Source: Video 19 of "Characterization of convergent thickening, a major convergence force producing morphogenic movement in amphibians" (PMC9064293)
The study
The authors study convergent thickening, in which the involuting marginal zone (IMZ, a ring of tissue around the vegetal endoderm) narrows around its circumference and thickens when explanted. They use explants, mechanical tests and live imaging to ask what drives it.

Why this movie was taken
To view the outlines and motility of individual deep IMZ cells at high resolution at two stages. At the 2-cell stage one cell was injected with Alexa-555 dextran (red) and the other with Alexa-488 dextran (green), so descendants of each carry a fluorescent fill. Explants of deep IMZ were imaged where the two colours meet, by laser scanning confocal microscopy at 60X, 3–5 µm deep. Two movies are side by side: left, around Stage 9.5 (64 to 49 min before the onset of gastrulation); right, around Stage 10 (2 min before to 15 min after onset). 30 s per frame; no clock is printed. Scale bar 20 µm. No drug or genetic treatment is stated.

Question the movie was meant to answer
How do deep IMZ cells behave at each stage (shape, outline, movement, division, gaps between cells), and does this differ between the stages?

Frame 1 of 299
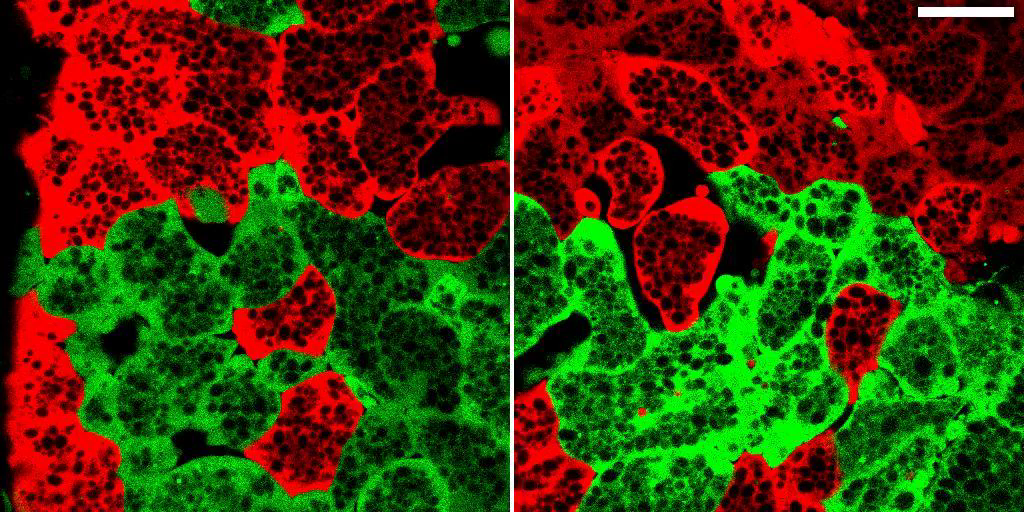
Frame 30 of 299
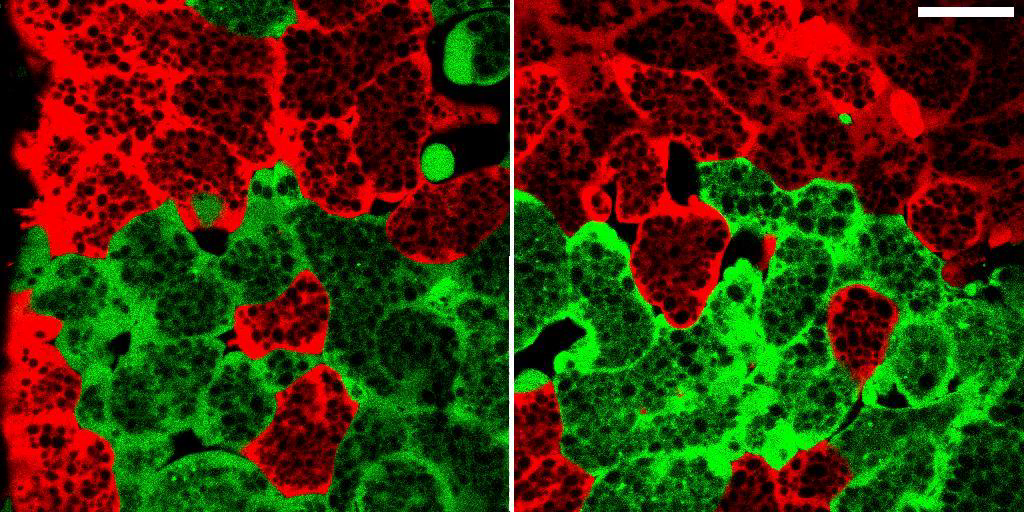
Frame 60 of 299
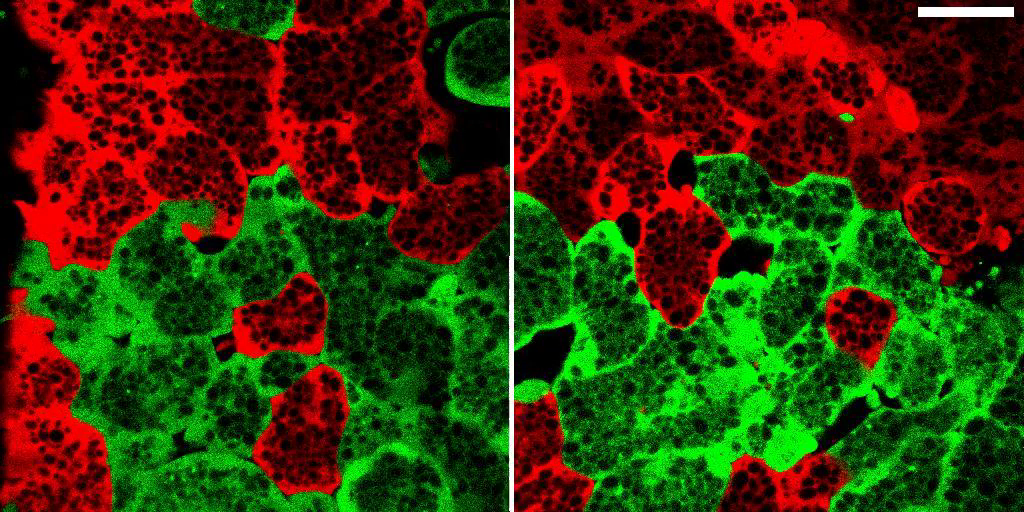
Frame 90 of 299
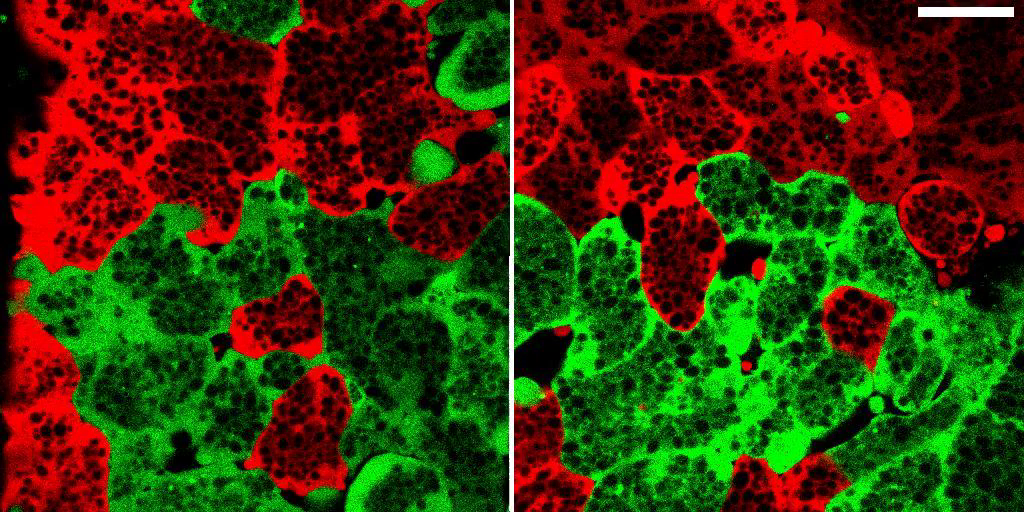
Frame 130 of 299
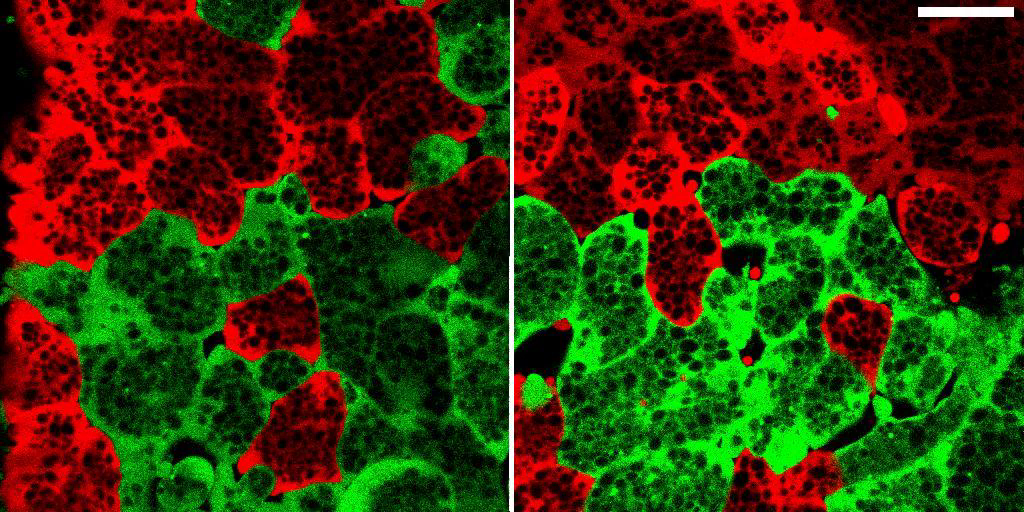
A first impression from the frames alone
Margin cells lose their clear, confluent cytoplasm as the free edge recedes and contacts later open. Seen: early on, these Alexa-555 cells look almost fused, with broad yolk-free cytoplasm between yolk clusters. This clear cytoplasm shrinks through the movie, yolk comes to fill the profiles, the upper part of the free edge recedes (clearest from about 208), and slits and a rounded cell appear by 274-290. Inference: one process, de-spreading with rising cortical tension, could link margin retreat, rounding and the late gap opening that the notes treat separately. The main alternative is slow drift to a deeper plane, where less yolk-free cortex is cut; bleaching would also dim the fill but would not move yolk. Choosing between these decides whether the apparent stage difference in gaps is real.

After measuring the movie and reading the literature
Fading clear rim is largely brightness and section change
In one frog-embryo explant, edge cells seem to lose their clear yolk-free cytoplasm, but about half of the measured fall can be produced by sudden changes in picture brightness, other regions fall almost as much, the free edge pulls back in only one notch, and gaps close before a few open, so a single loosening process is not supported.

The first reader proposed that cells at the free edge of a Stage 9.5 explant lose their broad yolk-free cytoplasm, that the edge recedes and that contacts then open, all through de-spreading under rising cortical tension.

The tests that would decide this are missing: there is no z-stack and no DNA marker. My own main test also went partly against what I first wrote. The movie holds only 30 distinct images of one explant, and red brightness falls in abrupt steps, two of them shared with the other panel, a separate recording. A measure based on yolk platelet positions falls from 0.214 to 0.123 in the upper margin. But when I changed only the brightness of an image to the levels after a step, the measure fell as well, accounting for about half of the total. Inside stretches of constant brightness no slope was significant, the first being borderline (p=0.051). Nor is the fall special to the margin: 8 of 11 windows fall, with two central green windows reaching 0.66 and 0.73 of their start against 0.58 for the margin; 3 rise. Red tissue also shifts ~6 µm in the plane. Brightness plus a changing section is the best account, with slow focus drift a live contributor. A small real loss at the margin is not excluded.

The edge does not generally recede. One notch deepens while the edge lower down advances to the picture border. Contacts do not simply open either: gaps of at least 10 µm2 number 5 at the start, 0 at k12 and 4 at the end, and total gap area follows the same course. The fastest fall in the margin measure comes while gaps are closing, the wrong order for one loosening.

Of the 4 late gaps, 2 (apparently one channel) lie beside a green pair with mirror-image yolk-free patches, 1 lies between rounded red profiles and 1 is beside neither. That position is seen; division as its cause is inferred. No rounded red cell (0 of 3) is seen to divide, and interphase rounding after lost adhesion is known in HeLa cells.

The source paper already reports that packing is broken locally as cells divide and that interstitial fraction does not differ between stages. Its only figure of this experiment shows one still and stage averages, so it neither confirms nor contradicts a trend within the movie.

Verdict: the image change is there, but it is heavily confounded; the unifying interpretation is not supported, and what is kept about gaps is already in the source paper.

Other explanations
(a) One de-spreading process with rising cortical tension: ~7%. For: yolk infill, notch and rounded profiles in one clone; margin ratio lowest of 11. Against: gaps fall from 5 to 0 while the margin measure falls fastest; the edge elsewhere advances; tension is not measured.
(b) Focus drift deeper as main cause: ~20%, and a likely contributor. For: 8 of 11 windows fall, including two central green ones (0.66, 0.73); larger profiles and a new central spot late. Against: 3 of 11 windows rise; yolk-pattern correlation does not collapse at the k12-14 step (0.70, 0.68), though this would not detect slow drift.
(c) Tissue moving through a fixed window: contributes to fixed-window values; the fall persists in a moving window, subject to the brightness problem.
(d) Bleaching: rejected, red rises between steps.
(e) Brightness steps alone: explain about half of the margin fall, not shown to explain the rest.
(f) Real local loss of thin yolk-free cytoplasm without tension change: ~10%; not excluded, not demonstrated.
(g) Late gaps from interphase rounding or wound/coverslip effects rather than division: not distinguishable here.

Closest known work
PMC9064293 (source, passages read): nearest for what is kept. Same: gaps or loosened packing arise locally where cells divide, with no stage difference in interstitial fraction. Differs: does not discuss yolk-free cytoplasm. Nothing new is left for the gaps beyond three located examples; a margin-specific yolk change would be new but is not established.
PMC10165398 (opened): interphase HeLa cells round after partial loss of substrate adhesion, through actomyosin and ERM, resembling mitotic rounding. Same idea as de-spreading; different cells, forced detachment.
PMC12448319 (opened by keyword): gap size in Xenopus prechordal mesoderm explained by pericellular matrix; no division-linked or yolk result in the passages seen.
PMC13144160 (opened by keyword): divisions during Xenopus gastrulation and in Keller explants; no gap measurement in the passages seen.
Petridou et al. 2019 (zebrafish mitotic rounding) was seen only as a reference in a check.

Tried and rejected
My first draft called the yolk-minima measure brightness-robust and said the green field changes little; both are withdrawn after a check. Bright-area fraction: jumps with brightness. Fixed-window yolk values (upper margin ~0.37 to ~0.25, green ~0.24 to ~0.20, inner red 0.17 to ~0.20): mix tissues that move, and the inner-red rise is not reproduced in a moving window (0.89). First gap segmentation: counted dark yolk-packed interiors; the stricter one still includes a few specks, so only gaps of at least 10 µm2 are counted. Automatic outline of the round red cell failed; no circularity is claimed. Video 20 footprint merged cells and gave no clean division-related drop, so it is not a positive control for rounding; the contact sheet only shows separate round cells near frame 401. Row-block edge medians depended on threshold.

